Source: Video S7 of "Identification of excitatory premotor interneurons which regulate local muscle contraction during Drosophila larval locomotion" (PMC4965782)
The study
The authors look for interneurons of the ventral nerve cord that take part in Drosophila larval crawling. They study two types repeated in each abdominal segment, CLI1 and CLI2, using calcium imaging, anatomy and optogenetics.

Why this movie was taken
It is the experimental case of a local stimulation test; a control without the Gal4 driver was filmed separately. CLI1 and CLI2 express the light-gated channel CsChrimson (CLI1/2-Gal4, UAS-CsChrimson). A third-instar larva is dissected with its body wall kept, and 488 nm laser light is applied to 2-3 neuromeres in the anterior or middle part of the abdominal nerve cord while the preparation is quiescent (no peristalsis). Which of the two sites was lit here is not stated. A CCD camera on a confocal microscope films the muscles in a single greyscale view; grey levels do not report neural activity. The paper measures segments A1-A5. Frame interval, light timing and scale are not given for this movie.

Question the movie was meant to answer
Does lighting a small part of the nerve cord change the length of any body-wall segments, and if so, which ones and when?

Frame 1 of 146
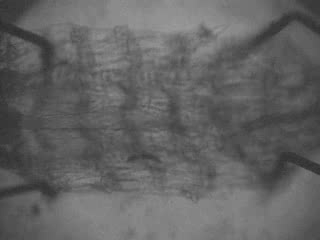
The body wall is a chain of repeated segments, each with its own sheet of muscles and, in the ventral nerve cord, a matching neuromere whose motor neurons drive them. The dissected larva is pinned flat at its corners, so muscle fibres show as fine lengthwise striations, interrupted by repeated darker transverse bands that probably mark segment borders. With no fluorescent reporter in view, muscle shortening is the only readout of nerve cord output: a contracting segment should draw its borders together.

In crawling larvae, motor output passes from one neuromere to the next, so segments contract and relax in sequence as a peristaltic wave. The experiment asks what CLI1 and CLI2 contribute. Light opens CsChrimson, a cation channel, and depolarises these interneurons in only 2-3 neuromeres. If they excite motor neurons, directly or through other cells, nearby segments should shorten; if they mainly recruit inhibition, segments should stay still or relax; if they trigger the wave circuit, contraction should travel.

For now the wall looks relaxed: the central bands are fairly evenly spaced and no segment is obviously bunched. That fits the reported quiescence, though one frame cannot prove stillness or show whether the light is on. These spacings are the baseline for later comparison.

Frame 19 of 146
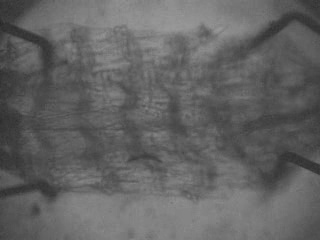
The nerve cord is sending no motor command strong enough to shorten any segment visibly. From frame 1 to frame 19 the presumed segment borders keep their spacing, the muscle fibres between them stay straight and aligned, and neither edge of the body wall puckers. The fibres look slightly crisper, but this is video compression settling rather than muscle tone changing.

This run of frames supports the quiescence that the first frame could only suggest. In dissected larvae with the nerve cord intact, peristaltic waves typically come in spontaneous bouts separated by pauses, so the motor circuits here are probably between bouts rather than disabled. That makes a useful baseline, because a later shortening would stand out against still muscle. Stillness does not prove that the neurons are silent, since subthreshold or weak motor activity would not show. Nor does it reveal whether CLI1 and CLI2 have been lit yet.

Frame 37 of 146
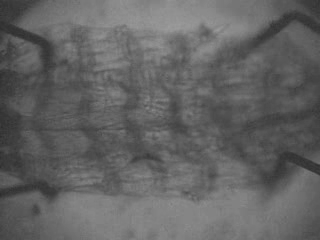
The motor circuits are still near rest, but some muscle is already pulling weakly and the body wall is creeping. The shift builds gradually over the interval rather than appearing at its end. By frame 37 the midline borders closest to the end with dark tissue at its margin, probably the brain and so the head end, have slid away from that end by about 4-7% of a segment's length. Borders farther along move half as much or less, and the flank opposite the dark curved fold hardly moves, so this is not the whole preparation drifting.

Segment lengths themselves change by only about 2%, which is too little to name a contracting segment. Because the slide shrinks along the body, several mid-body segments are probably each shortening slightly and drawing out the relaxed wall at the head end. The cause could be low tonic motor activity or the start of a spontaneous bout. Whether CLI1 and CLI2 are involved cannot be told without the light timing.

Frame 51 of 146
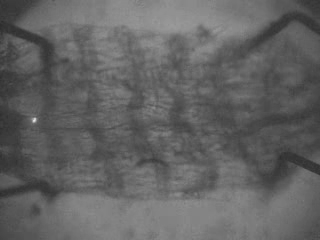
Light probably reaches CLI1 and CLI2 during this interval: a bright spot, presumably the laser, appears on the midline at frame 49. The muscles were not fully still before it. From frame 37 to 46 the midline creep sped up, carrying the first clear border beyond the spot a further tenth of a segment's length away from that end, and the segment between the first and second borders had already lost a few percent. That part cannot be light-evoked.

The flanks give the cleaner test, because they had moved least. By frame 51 the flank opposite the dark curved fold shortens by about 3-4% in two neighbouring segments at once, the first border moving away from the spot and the third moving toward it. The segment between the second and third borders also starts to shorten on the fold-bearing flank. The segment nearer the spot keeps its length.

This abrupt start suggests that depolarised CLIs are recruiting motor neurons on top of weak earlier activity. The spot does not name the responding segments: the larval nerve cord lies well forward, and its nerves run back to more distant muscles.

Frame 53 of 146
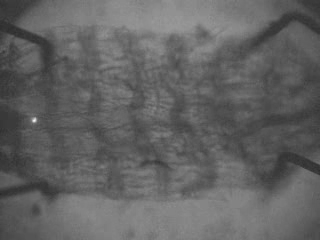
The motor neurons of two neighbouring segments now appear to drive their muscles harder while the presumed laser spot stays on. The segment between the first and second borders beyond the spot shortens most on the flank opposite the dark curved fold, where it has lost about a tenth of its pre-light length. On the fold-bearing flank it has hardly changed. The next segment, between the second and third borders, has lost about 7-10% on both flanks, so it is a responder in its own right. The segment nearer the spot keeps its length while it is carried along, and the wall still nearer the head end is drawn out, as relaxed muscle would be.

Opposite borders moving toward each other on the flanks rules out uniform drift and favours local contraction. Depolarised CLIs are probably exciting motor neurons, directly or through partners, unevenly on the two sides, although a growing spontaneous contraction is not excluded. With two segments starting together within a few frames, there is no clear travelling wave.

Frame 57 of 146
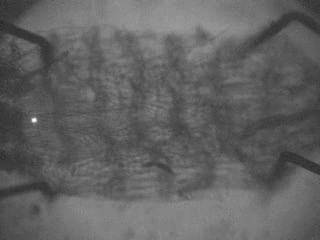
The motor neurons keep the two active segments contracting, and a third segment is now joining. At the midline the first border beyond the presumed laser spot moves still closer to the second, which barely shifts, and fine transverse wrinkles replace the straight lengthwise folds between them, as when fibres shorten beneath slack tissue. That segment has lost nearly a quarter of its resting length on the flank opposite the dark curved fold. The segment beyond the second border is shortening most on the other side, by up to about a fifth. The shortening is steady from frame 53 to 57, without a pause.

The segment nearer the spot is carried away from the spot at both edges and starts to lose length itself, about a tenth at the midline on the fold side, where oblique creases appear nearby. A relaxed segment dragged by its neighbour should lengthen, so its own muscles are probably beginning to contract.

Recruitment toward the spot could be the start of a wave, but the earlier responders show no release. Sustained shortening under light fits excitation by the CLIs, while a spontaneous bout remains possible.

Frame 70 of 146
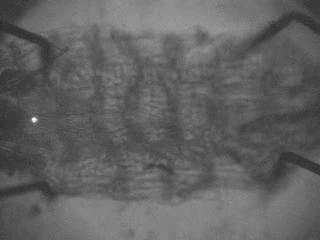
Contraction is now recruited in the segment nearest the nerve cord, while the two segments that shortened first stay contracted. Shortening carries on past frame 57 and only levels off by about frame 70. The segment nearer the spot changes most in this interval, losing about a sixth to a fifth of its resting length at the midline. It also develops crumpled folds on both flanks, which passive stretch would smooth, so its own muscles are probably contracting, as suspected at frame 57. The segment between the first and second borders is now about a third shorter than at rest on the flank opposite the dark curved fold. The segment beyond it stays short too, chiefly on the fold-bearing side. The second and third borders slide back toward the spot at the midline, so the pull has shifted toward that end.

The spot stays on, so sustained CLI depolarisation probably excites motor neurons in several neighbouring neuromeres. The dark rounded lobes now visible at the spot end are probably the brain. The spread is then headward, as in a forward crawling wave. Without clear relaxation behind it, staggered local contraction fits equally well.

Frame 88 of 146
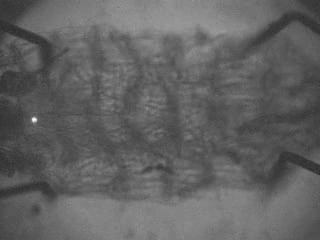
The contracted segments hold their shortening while the presumed laser spot stays on, which suggests that their motor neurons are still being driven. The first and second borders beyond the spot stay close together, with at most a slight creep toward it, and the wrinkles between them persist. The nearer segment also keeps its oblique creases, and no segment clearly re-lengthens. On one flank the dark curved fold arches up progressively, as slack tissue would if muscle beneath or beside it stayed short.

This plateau weakens the travelling-wave reading raised at frame 70. In crawling larvae, each segment relaxes as the wave passes on, whereas here early and later responders remain short together. Sustained CLI depolarisation probably maintains excitation of motor neurons in a few neuromeres without a complete peristaltic cycle, although an unusually slow or stalled spontaneous contraction could look the same. Whether the muscles relax once the light goes off would be a useful test.

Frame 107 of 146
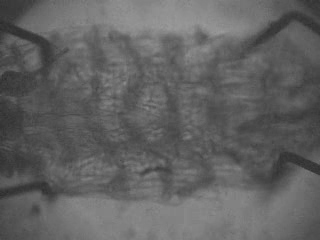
The muscles stay short after the light appears to go off, so the contraction does not depend moment by moment on continued illumination of CLI1 and CLI2. The presumed laser spot is still there at frame 97 and gone by frame 101. Yet through frame 107 the first and second borders beyond its former site stay close together, the wrinkles between them persist, and no segment clearly re-lengthens. Only the curved fold's arch looks slightly flatter at the end, too small a change to call relaxation.

This is the early part of the test set up at frame 88, and it leaves the cause open. Motor neurons may keep firing through persistent network activity, muscle tension may be decaying slowly, or slack tissue may hold its shape until a neighbour pulls it out. CsChrimson closes within tens to hundreds of milliseconds in other work, but without the frame interval this lag cannot be compared with that. A spontaneous contraction outlasting the light also remains possible.

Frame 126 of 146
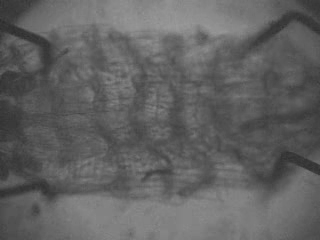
The contracted segments begin to give way unevenly rather than all relaxing together. Little changes until about frame 112. The midline borders then slide away from the end holding the dark rounded tissue, probably the brain, and keep moving to frame 126. The segment nearest that end recovers most: it regains over half of the length it had lost at the midline, and its wall smooths and shows lengthwise striations again, as relaxing or stretched muscle would. The segment between the first and second borders lengthens modestly on the side of the midline away from the dark curved fold. The second border moves most and the third less, so the segment between these two narrows there, and the wall beyond the third border shortens as well. The flanks shift less than the midline.

Motor drive or muscle tension is probably decaying sooner toward the head end, while segments farther back still pull. Their narrowing during this release could be taking up the slack, or could be renewed contraction. The delayed, partial release fits waning drive after the light, but does not prove that the CLIs caused the contraction. No clear travelling wave appears.

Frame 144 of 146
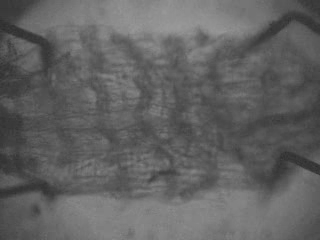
The muscles have not all returned to rest: contraction is fading toward the head end while segments farther back draw tighter. At the midline, on the side away from the dark curved fold, the segment nearest the dark rounded tissue is back to about its resting length. The next segment, between the first and second borders, lengthens a little more but stays about a tenth short. The second border creeps farther away while the third moves less, so the segment between them keeps narrowing and keeps its wrinkles. The wall just beyond the third border narrows too, and both are now about a sixth shorter than at rest there, the shortest they have been on that side of the midline.

Waning drive alone would let these segments lengthen, so either weak renewed motor activity is shortening them or residual tension is taking up slack released by their neighbours. The curved fold on the flank flattens in the last few frames, so muscle there may be easing while midline fibres still pull.

The light spot has not returned, so these late movements are not directly light-driven. No ordered sequence of contraction and relaxation is complete, so the movie still supports local shortening better than a full wave.

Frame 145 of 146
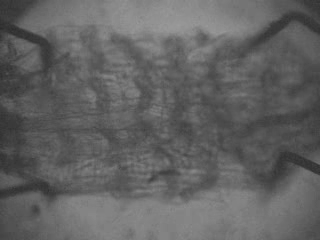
The muscles hold the partly contracted state they had reached, with no new contraction or release in this single frame step. The segment borders keep their spacing at the midline and on both flanks, the segment between the second and third borders stays short and wrinkled, and the curved fold is no flatter than before. The muscle texture near the dark rounded tissue looks different only because the video compression refreshed, so it is not evidence that fibres there tightened or eased.

One step is too short to show whether motor drive is still changing, since the late changes were slow creeps over many frames. The movie is therefore ending before all the segments regain their resting spacing. That leaves open whether residual or renewed motor neuron firing, slow loss of muscle tension or slack tissue keeps some segments short after the light.

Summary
Each body-wall segment is moved by muscles that motor neurons in its matching neuromere drive, and crawling normally passes this drive along the cord as a wave. Here CsChrimson allows light to depolarise CLI1 and CLI2 in only a few neuromeres. The wall was nearly still at first, but its midline crept slowly away from the probable head end and sped up before the light, while the flank opposite the dark curved fold hardly moved. The presumed laser spot was on from frame 49 to frame 100. By frame 51 two neighbouring mid-body segments began to shorten on the flanks, and from about frame 57 the segment nearer the spot joined them. Shortening levelled off by about frame 70 and held as a plateau, without the sequential relaxation of a complete wave. After the spot went off the muscles stayed short until about frame 112. The segment nearest the spot's former site then recovered most, while segments farther back narrowed at the midline through frame 145.

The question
Yes for this preparation, with a caveat about cause. Three neighbouring mid-body segments shortened strongly once the spot was on. The two between the first and third borders beyond the spot began together (frames 51 and 53). The first of these lost about a third of its length on one flank by frame 70, and the second lost about a fifth to a quarter on the other, fold-bearing side. The segment nearer the spot followed (frames 57 to 70) and lost about a sixth to a fifth at the midline. All stayed short beyond the light (frame 107). In the separately filmed control without Gal4, a spot lit for a similar number of frames (49 to 119) produced no measurable change in the body wall. That supports CLI-driven excitation of motor neurons and argues against an effect of light alone. However, part of the midline shift here preceded the light, so a spontaneous contraction may have contributed, and each condition is seen in one animal. Brain-like lobes suggest that the spot end is the head end, but segment numbers cannot be assigned.

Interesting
First, shortening outlasted the light (frames 101 to about 112). Motor circuits may keep firing, or muscle tension may decay slowly. I am confident of the persistence, not of its cause. Motor nerve recordings with logged light timing would separate the two.

Second, two segments shortened together and a third, closer to the head, joined later, yet all stayed short (frames 51 to 88), and the first two contracted most on opposite sides of the body. Local CLI drive might recruit neighbouring motor pools unevenly without engaging the circuit that ends each segment's contraction. Confidence is moderate, because neighbours also pull on each other passively. Motor neuron calcium imaging during lighting of single neuromeres could show the true order.

Third, after the light, the segment between the second and third borders and the wall just beyond it became the shortest they had been on one side of the midline, about a sixth below rest, while segments toward the head end lengthened (frames 112 to 144). Waning drive alone does not explain this, so renewed motor output or residual tension taking up slack are the candidates. Confidence is low to moderate. Recording from the muscles, or cutting one segment's nerve, would distinguish active from passive change.

